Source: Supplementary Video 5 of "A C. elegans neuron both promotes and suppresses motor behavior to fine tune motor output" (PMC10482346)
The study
The authors use optogenetics, laser ablation, calcium imaging and genetics in the nematode C. elegans to ask how one pair of interneurons, RIM, works with other neurons to control reversals (backward crawling).

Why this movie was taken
It belongs to a set of 10 min recordings of spontaneous behaviour in different genotypes, including wild type (N2). This one is an avr-14(ad1302) mutant; avr-14 encodes a glutamate-gated chloride channel, a type of receptor known to mediate inhibitory responses. Day 1 adults were moved to plates without food and recorded with an automated single-worm tracking system, with no light stimulus to trigger behaviour. There is one panel, in greyscale, with no fluorescent marker; the worm is the dark body. Because the worm is tracked, the background may shift as the view is re-centred. The label reads 8x speed, and the printed clock (minutes:seconds) runs from 00:00.00 to 09:57.56. No scale bar is given. The authors score a reversal when the worm stops moving forward and backs up by at least half a head swing.

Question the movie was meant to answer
How often, and for how long, does a freely crawling worm lacking normal avr-14 reverse spontaneously?

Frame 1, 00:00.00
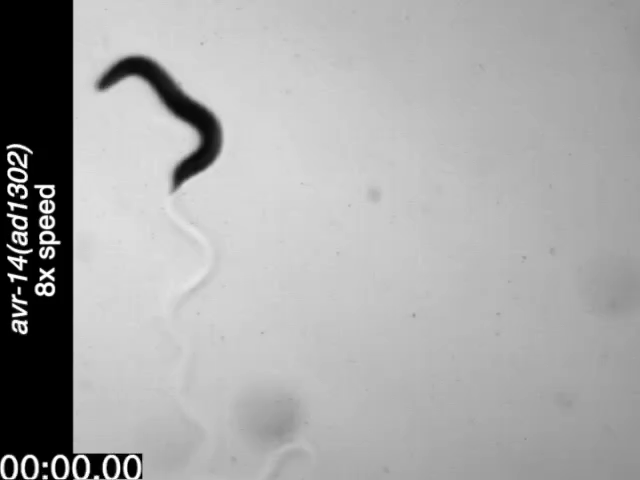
An adult C. elegans crawls on its side, using alternating contraction of dorsal and ventral body-wall muscle to pass bends along its body and push against the agar. In other work, forward waves run head to tail, driven by B-type motor neurons and the command interneurons AVB and PVC, while reversals use A-type motor neurons with AVA, AVD and AVE. RIM is coupled to this reversal circuit by gap junctions and chemical synapses, and releases tyramine and glutamate. Glutamate can also inhibit, by opening chloride channels such as those containing AVR-14. If that inhibition helps set when reversals start or stop, its loss should alter their frequency or length. Off food, worms typically reverse often at first as they search locally, so spontaneous events should be available to count.

The mutant has most likely just been crawling forward. A sinuous groove in the agar leads up to its tapered rear end, presumably the tail, and none is visible ahead of the other end. The body holds smooth, opposing bends of similar shape to those in the groove, so the mutant can evidently still generate a coordinated wave. One frame cannot show whether the worm is moving now, or give any reversal rate.

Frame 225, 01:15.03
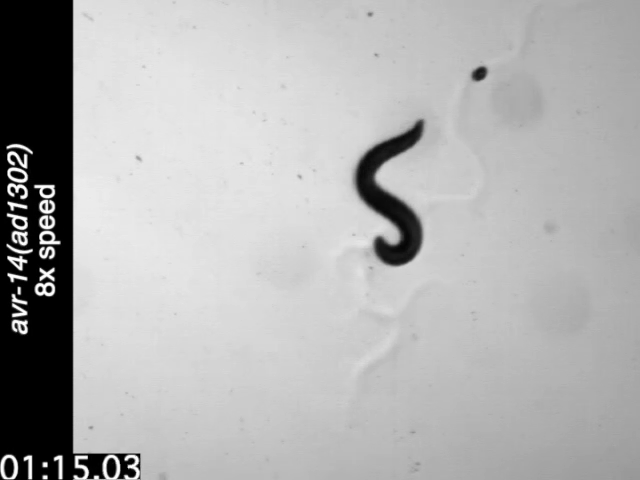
The mutant switches from travelling to local reorientation, and it does so by backing repeatedly. For about 60 s it crawls mostly forward, laying new groove behind the thin tail, which confirms which end leads. A brief reversal interrupts this at 10–13 s: the head is drawn back along its path by about 0.2 body length, then folds to one side and leads off on a new course by about 20 s. At about 30 s a bulge appears at the midbody, where the vulva opens, and by 38 s an egg lies on the track behind the tail. Egg laying thus continues without stopping locomotion, and the bulge marks the ventral side.

From 60 s three reversals follow in quick succession. The worm backs by about 0.5 body length at 60–64 s, folds its head deeply toward the ventral side, backs again by about 0.7 at 66–70 s, advances briefly, and backs by about 0.4 at 73–75 s. All exceed half a head swing. AVA, A-type motor neurons and probably RIM presumably drive each bout, with forward drive winning only for seconds between them. Whether this depends on avr-14 needs the wild-type comparison.

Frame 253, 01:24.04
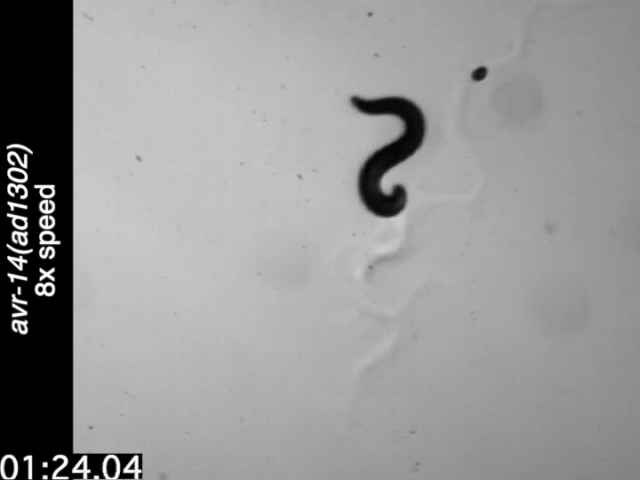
The mutant makes a brief forward run, then reverses again. From 75 to 80 s the hooked front end unrolls and leads, swinging from side to side while the pointed tail is drawn after it, with at most a very small backward slip at 77–78 s.

The direction flips at about 81 s. By 84 s the tail leads, adding a new bend at the rear, while the front withdraws and exposes fresh groove beyond the head. The stationary egg shows that this is real displacement: the body slides back by about 0.6 body length in 3–4 s, well over half a head swing. Such a fast switch fits AVA and A-type motor neurons taking over from the forward circuit, presumably with RIM active, though no neurons are imaged.

The worm ends with its head tightly curled toward the ventral side, which could precede a turn or simply follow the bend of its track. The event's end is not yet seen. The mutant can therefore start reversals readily, but its rate and duration still need comparison with N2.

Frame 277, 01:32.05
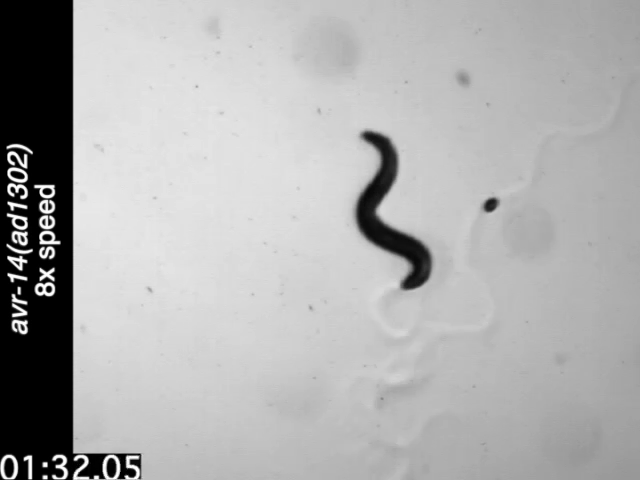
The mutant alternates rapidly between forward and backward crawling, as if neither motor state holds for long. The earlier reversal ends by 85 s: the tail is drawn in and the head advances around its own bend until it touches the body. This looks like the start of an omega turn but is not completed. Between 85 and 87 s the direction flips again, and the tail leads until at least 89 s while the head withdraws along its path, exposing a looped groove. Measured against the stationary egg, this second reversal clearly covers more than half a head swing. By 91 s the worm has slipped forward again, and by 92 s it is backing once more, adding a new tail bend.

Such switching suggests that AVA and its partners, probably with RIM, compete closely with the forward circuit. Weakened chloride-channel inhibition could make either state less stable, but wild-type worms just removed from food also hesitate and reverse, so the N2 comparison must decide.

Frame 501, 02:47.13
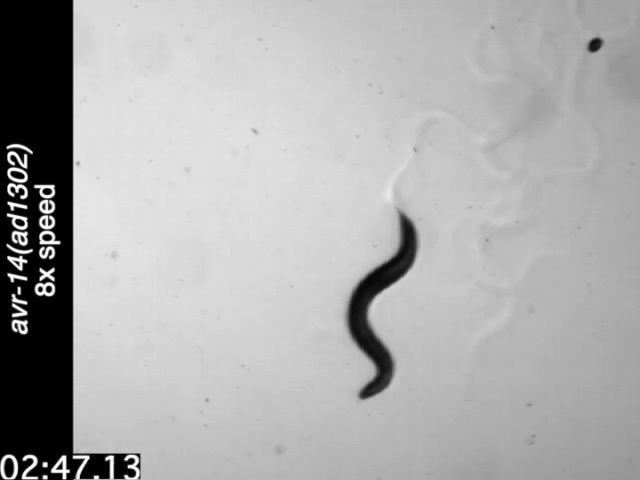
The mutant completes an omega turn, then backs again and again before a second full turn releases a forward run. The backing already under way at 92 s continues to about 94 s. The head then curls ventrally to meet the tail, slides past, and leads away by 98 s on a nearly opposite course, at first at 0.2–0.3 body lengths per second. That burst is short. Scorable reversals of about 0.2–0.4 body length follow at 103–105, 117–119, 122–124, 126–128 and 130–132 s, with a smaller one at 108–110 s.

By 133–136 s the head has looped across the body, as in an omega turn, but the worm undoes the loop by backing out at 136–138 s. It backs again at 139–141 and 144–146 s. A second ventral loop closes at 147–150 s, and this time the head slides through and leads off at about 0.3 body lengths per second, then mostly forward at about 0.1 to 167 s.

Forward and reversal states evidently alternate every few seconds. AVA, probably with RIM, presumably recaptures the motor system repeatedly, even after a turn has begun. Weakened inhibition could cause this, but so could ordinary local search.

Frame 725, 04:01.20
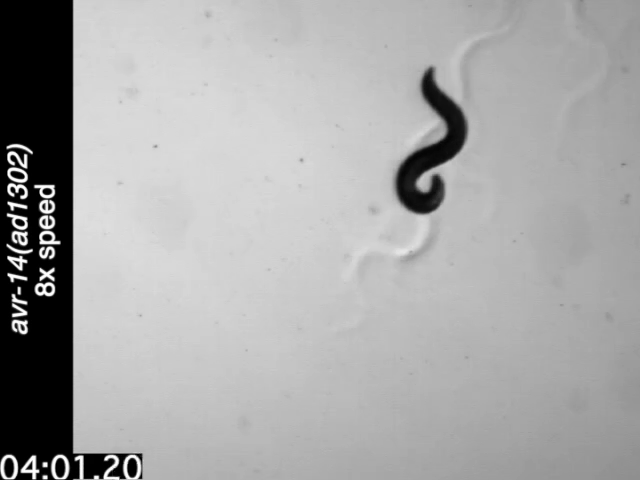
The forward run is not sustained: the mutant keeps its heading but creeps, gaining only about one body length over the next minute because short backward bouts keep cancelling its progress. It slips back by about 0.2 body length at 168–170 s, then advances very slowly to 186 s. A clear reversal of about 0.5 body length follows at 186–189 s, exposing groove beyond the head. Smaller bouts of 0.15–0.3 come at 210–212 and 220–222 s, with slips of only 0.10–0.15 near 181, 196, 199 and 226 s that may fall short of half a head swing.

From 233 to 240 s the worm backs for about 7 s, covering about 0.7 body length, fast at first, slower in the middle, then fast again. By 241 s its head is hooked tightly toward the ventral side, probably the start of an omega turn.

The slow advance therefore reflects repeated interruption as well as weak forward steps. AVA, probably with RIM, presumably drives the backing, while forward drive through AVB and B-type motor neurons regains control each time but rarely holds it for more than about 10–15 s.

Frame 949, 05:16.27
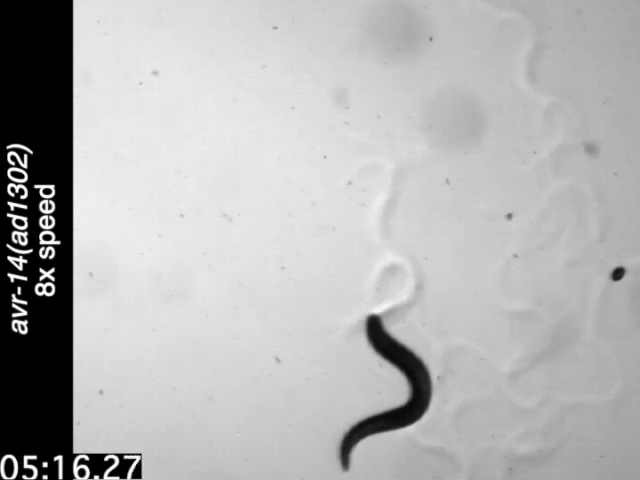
The mutant completes a slow omega turn, then again breaks its forward movement with backing. From 241 to about 253 s the head coils against the ventral side of the body, stays curled for several seconds, and finally slides out across the body to lead away on a new course. A reversal of about 0.55 body length at 259–262 s soon ends that run, and the head folds ventrally and redirects the worm by about 266 s, a sharp turn without a closed loop.

Forward crawling then dominates to about 295 s, with only short backward bouts of about 0.2 and 0.13 body length near 277 and 283 s. Two more short ones follow at 295–301 s, then a longer reversal of over 0.5 body length from 303 s. The head loops ventrally across the body by 309–312 s, but instead of completing the omega turn the worm backs out of the loop by 314 s and keeps backing to 316 s, exposing the looped groove beyond its head.

AVA, probably with RIM, presumably regains control even after turning motor neurons such as SMD and RIV have bent the head deeply. Whether avr-14 loss causes this remains untested here.

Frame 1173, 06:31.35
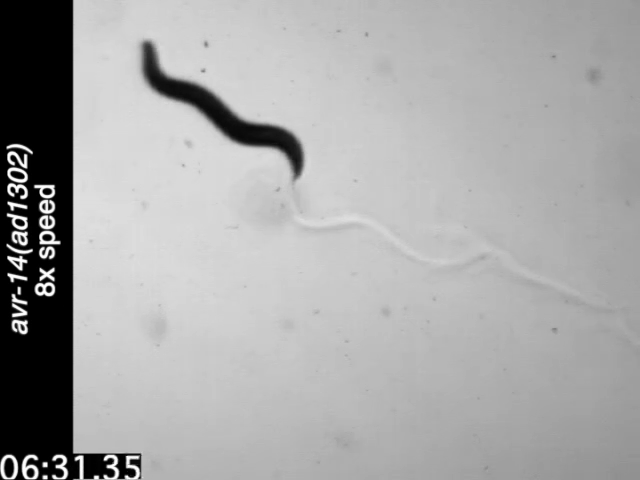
The mutant turns out of its long backing, reverses once more, then settles into a prolonged, mostly forward phase and leaves the area it had been searching. From 317 to 319 s its head again loops ventrally across the body; it withdraws by about 320 s, the body coils tightly to 323 s, and by 325 s the head uncoils and leads away at up to 0.25 body lengths per second.

The longest reversal in this interval follows at 335–339 s: the tail leads for about 4 s and the body slides back by about 0.8 body length, exposing groove beyond the head. The head then bends deeply, but no loop closes and forward crawling resumes at 341 s. From then to 391 s the worm travels about 5 body lengths along its path. A reversal of about 0.2 body length at 373–375 s is the only scorable one, apart from very small slips near 349 and 351 s.

The forward circuit, including AVB, can therefore dominate for tens of seconds without normal AVR-14, with AVA and probably RIM presumably quieter. The shift resembles the dispersal that follows local search off food in wild type, so it need not reflect the mutation.

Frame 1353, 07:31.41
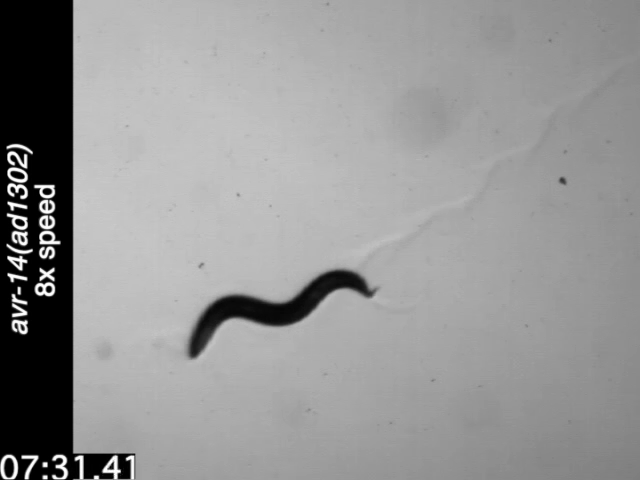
The mutant stays mostly in forward dispersal, broken by two scorable reversals. At 400–402 s it backs by about 0.25 body length, folds its head to the ventral side, and turns a sharp corner. It then makes an unusually fast forward run: from 405 to 410 s it covers about 0.3–0.35 body lengths per second, two to three times its ordinary pace, before slowing. The faint spur at the corner marks where the head had been before it backed.

From 411 to 441 s its waves carry it about 1.2 body lengths per 10 s along an almost straight course, with no measurable backing. This argues against a general motor defect and suggests that AVB and B-type motor neurons dominate.

At 441–444 s it backs by about 0.5 body length, exposing groove ahead of the withdrawn head. No turn follows: it crawls forward again from 444 s, with slips of only about 0.1–0.15 body length at 447–448 and 450–451 s. AVA and probably RIM thus take over only briefly, and less often than during the early local search. Such spacing may simply reflect time off food.

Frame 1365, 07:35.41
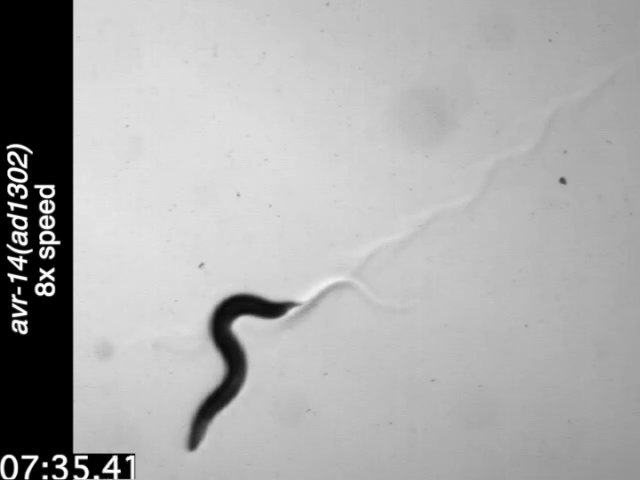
The mutant turns sharply and resumes forward crawling, now on a new course. The turn does not directly follow its last scorable reversal, which had given way to forward crawling several seconds earlier; it follows a last small backward slip. From 451 to 452 s its body stays nearly still while the head folds deeply back toward the ventral side without touching the body. By 453 s the head has unrolled and leads, the tail slides through the existing bends, and the head swings the opposite way by 454 s. The bend stays almost fixed on the agar while the body threads through it, redirecting the worm well away from the groove it had abandoned; this is a sharp turn, but not a closed omega.

The body advances about 0.4 body length in 3 s, similar to its earlier forward pace, so the forward circuit recovers promptly. Head motor neurons such as SMD and RIV probably made the fold, perhaps as a brief AVA and RIM drive too weak for a scorable reversal waned. The side groove left behind the tail is the mark of the earlier backing.

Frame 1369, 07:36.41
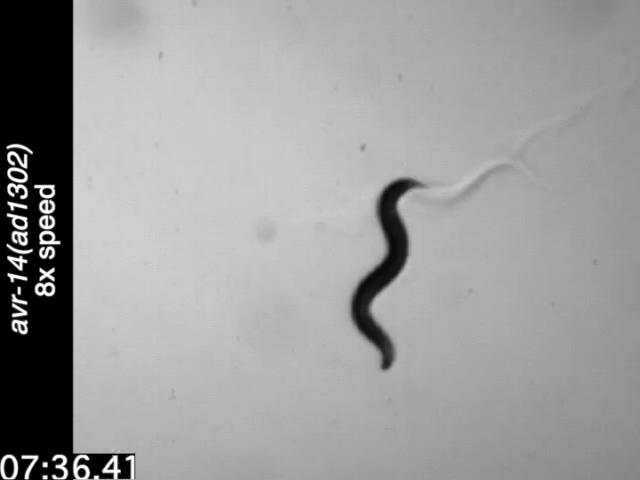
The mutant keeps crawling forward out of its turn, and the sharp bend is being replaced by an ordinary travelling wave. Measured against stationary agar marks, the tail slides forward about 0.15 body length in 1 s, close to the pace of the preceding seconds. The body bends hold nearly the same places on the agar while the worm threads through them, so little of the push is lost to slip. The turning bend now lies only in the rear of the body. At the front, the head has swung across to form a new opposite bend, and its tip is already curving back for the next swing.

This fits head motor neurons returning to regular alternation, with AVB and B-type motor neurons probably carrying each bend rearward, and AVA and RIM less active. No backing occurs here, so the reversal-and-turn episode appears finished. A 1 s forward step cannot show how losing AVR-14 affects reversal rate or duration.

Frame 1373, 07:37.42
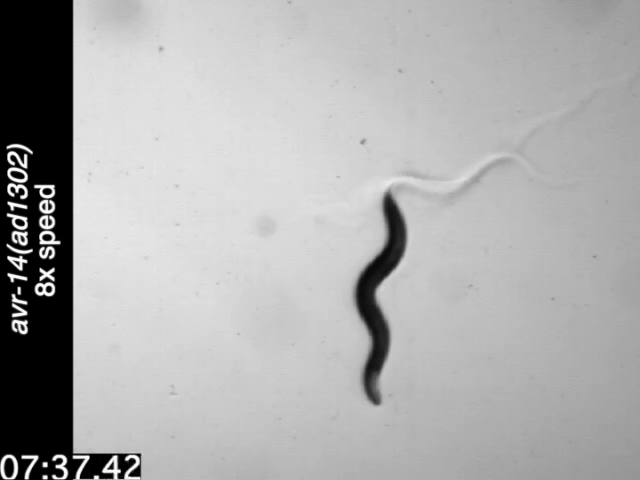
The mutant has now fully left its turn and is running forward along the new course. Against stationary agar marks, the tail advances about 0.2 body length in 1 s, similar to or slightly faster than before. The tail tip slides out of the turning bend, which now remains only as empty groove behind it. The other bends stay almost fixed on the agar, with slight backward slip, as the body threads through them, so muscle force still converts efficiently into travel.

The head adds another bend opposite the one it had just started, and its tip is beginning to curve back again. These front bends are shallower than those behind, giving a straighter body. This fits head motor neurons settling into regular, moderate alternation after the deep turning fold, with B-type motor neurons and AVB probably sustaining the forward wave and AVA and RIM quieter.

No reversal begins, and such a short step says little about reversal frequency without AVR-14.

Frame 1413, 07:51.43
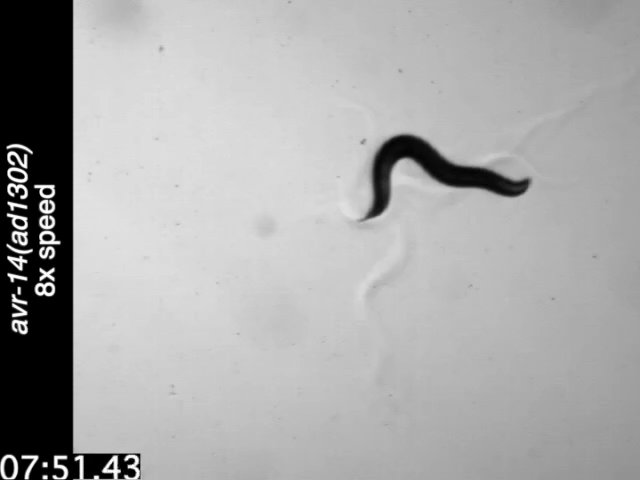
The mutant abandons its forward run for a clear reversal, then performs a full omega turn. Forward movement slows to a stop by 459 s. From then to 463 s the tail leads, folding into new bends, and the body slides back by almost 0.9 body length, leaving groove empty beyond the head, well over half a head swing. Backing averages about 0.2 body lengths per second and peaks near 0.3, faster than the preceding forward crawl. The reversal lasts about 4–5 s.

By 464 s the head is curling ventrally to meet the body near the tail. It slides past by 466 s and leads away close to its old inbound track while the tail threads through the bend. AVA and A-type motor neurons, with RIM, probably drove the backing. In other work, RIM tyramine helps link long reversals to deep, usually ventral turns (PMC3614513), and SMD and RIV help shape them; that link appears usable without normal AVR-14. A second scorable reversal within about 20 s weakens my suggestion that reversals had become sparse.

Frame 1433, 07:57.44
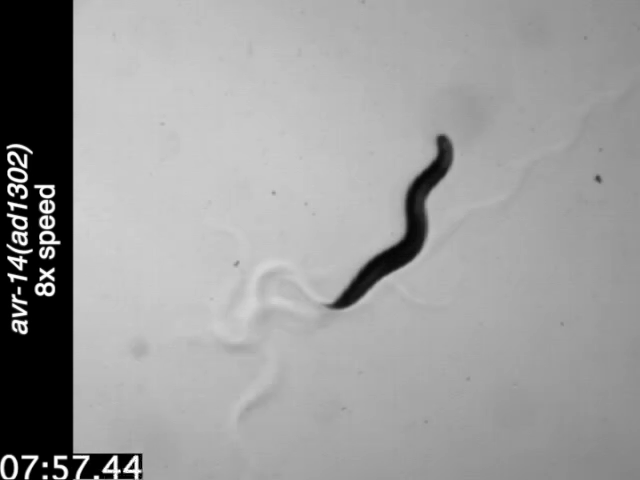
The mutant runs forward out of its omega turn, but not evenly. Over 6 s the tail threads along the body's path for about 0.6–0.7 body length. The deep bend made at 472–473 s stays almost fixed on the agar until the tail reaches it, so the wave is gripping well. Between 474 and 475 s, however, the tail hardly moves, while the head, which had reached the old inbound groove, swings to the opposite side and the front bend shifts sideways. The worm then resumes its pace on a course diverging from that groove, with shallower bends by 477 s.

AVB and B-type motor neurons probably sustain the run, while head motor neurons such as SMD and RMD steer by changing the swing. The stall could be a brief hesitation, perhaps weak AVA/RIM activity that failed to reverse the worm, or simply slip during steering. A tiny backward slip between samples is possible, but no scorable reversal is visible. Forward control thus survives this interruption without normal AVR-14.

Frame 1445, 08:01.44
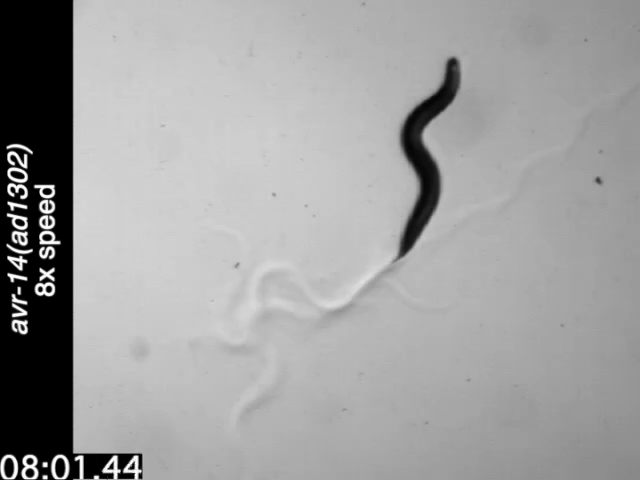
The mutant keeps crawling forward and steers farther from its old inbound groove, using one unusually deep head swing followed by a swing to the opposite side. By 478 s the head is hooked back toward the side away from that groove. By 479 s it has advanced and begun curving the other way, and it is starting the next bend by 481 s. The hook flattens and slips slightly backward as it passes into the body, but its bend persists and leaves the front half on a rotated course.

The tail meanwhile follows the path at about 0.1 body length per second, without a stall or any visible backward step. Head motor neurons such as SMD probably biased the bend while AVB and B-type motor neurons sustained the wave. The hook could also be a search movement with no lasting steering command. Since a deep head bend occurs here without a reversal, bending alone is not evidence of AVA/RIM activity, and this interval adds no reversal to the count.

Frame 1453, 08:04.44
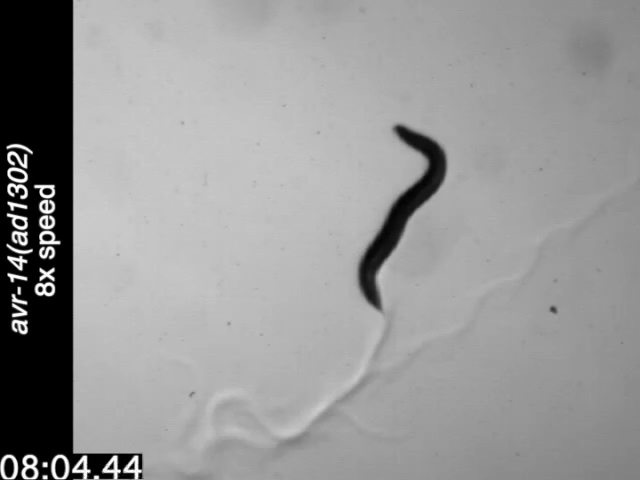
The mutant keeps crawling forward but steers again, with two opposite head swings of unequal effect. By 482 s its head has hooked toward the old inbound groove. It swings back by 483 s, and by 484 s it reaches far to the other side, roughly at right angles to the midbody. The first bend largely flattens as the body moves through it, leaving the midbody nearly straight. The second bend holds its place on the agar from 483 to 484 s, so it could redirect the body if it is passed rearward. The tail follows steadily at about 0.1 body length per second, laying groove that diverges from the old track.

SMD and RMD head motor neurons probably bias the swings while AVB and B-type motor neurons sustain the wave. In other work, tyramine from RIM suppresses head swings during touch-evoked reversals, so vigorous swinging here fits low RIM output, though nothing measures it. The deep bend could also be exploratory. No reversal is visible.

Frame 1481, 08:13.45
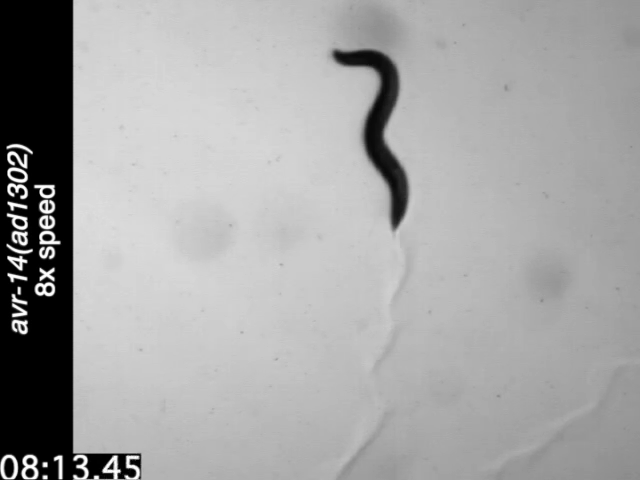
The mutant settles from uneven steering into a steady forward run, then makes another deep head bend. The tail lays fresh groove for roughly 1.4 body lengths in 9 s, or about 0.15 per second, somewhat faster than during the preceding head swings. The strong bend at 484 s flattens somewhat as it passes into the body, but it leaves the worm on a more steeply diverging course from the old groove, so it was not purely exploratory. From 486 to 492 s the head makes smaller alternating swings, and the body carries several regular bends.

This fits coordinated head motor neuron output, with AVB and B-type motor neurons sustaining the wave and AVA and RIM probably less active. At 493 s the head bends nearly at right angles to the neck, on the same side as at 484 s. That could reflect biased SMD or RMD drive, or just search. The tail is still advancing, so no reversal has begun, and none is visible in this interval.

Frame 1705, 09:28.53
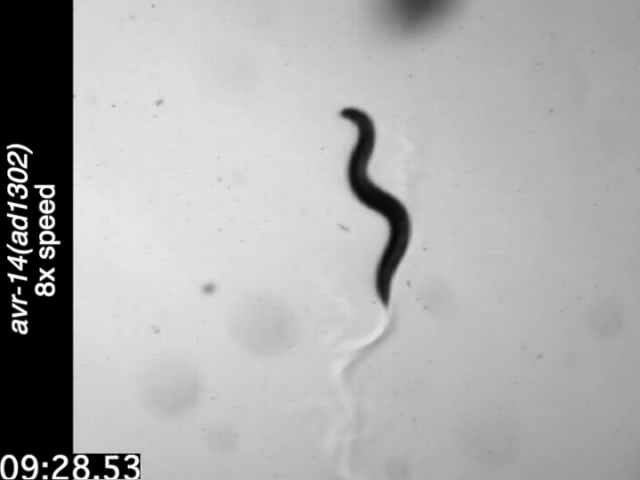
The mutant's forward run holds for another 30 s, then breaks down into repeated reversals. From 493 to 523 s the worm keeps crawling at about 0.13 body lengths per second. A hesitation at 501–503 s is the only interruption: it slips back by less than 0.1 body length, swings its head across to the opposite side and leaves a short empty groove where the head had probed, then continues on a new course. This is steering rather than a scorable reversal.

From 523 s the pattern changes. The worm backs by about 0.4 body length at 523–525 s, 0.8 at 533–537 s, 0.3 at 538–540 s, 0.2 at 547–548 s and 0.35 at 561–563 s. Each time the head withdraws from fresh groove and the tail leads off its old track. No omega turn follows any of them; forward crawling resumes within a second or two, usually with a head swing and a modest change of course.

AVA and probably RIM seem to keep interrupting AVB-driven crawling, which further weakens my idea of sparse late reversals. Most bouts last only 1–4 s, but the role of AVR-14 still needs N2.

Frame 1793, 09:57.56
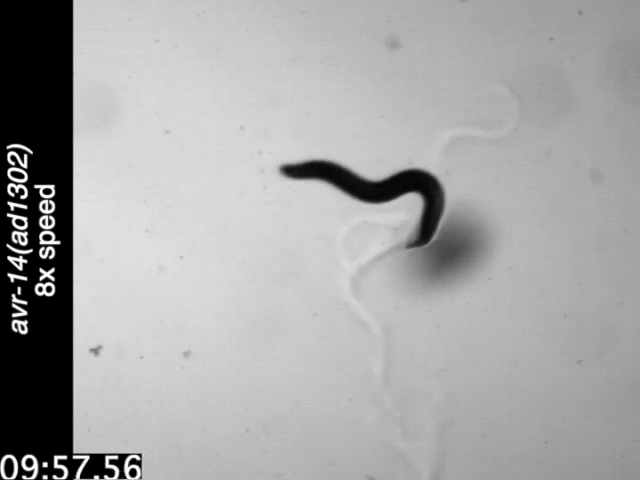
The mutant ends the recording as it behaved for much of it: a forward run gives way to a reversal, followed by a full omega turn. AVB and B-type motor neurons probably drive the run. The worm gains about half a body length by 573 s, then backs by about 0.2 at 575–577 s while the head withdraws and swings to the opposite side, so this short bout just passes half a head swing. Crawling then recovers to about 0.1–0.15 body lengths per second on the redirected course.

Between about 589 and 592 s the worm backs up at more than 0.25 body lengths per second: groove lies empty where the head had been, and the tail moves backward off its track, by well over half a body length in about 3 s. The head curls ventrally to meet the rear body by 592 s, and by 597 s the loop has opened and the head leads away on a sharply different course.

AVA, probably with RIM, thus still couples reversal to deep turning without normal AVR-14. Whether these reversals are unusually frequent or short needs scoring against N2.

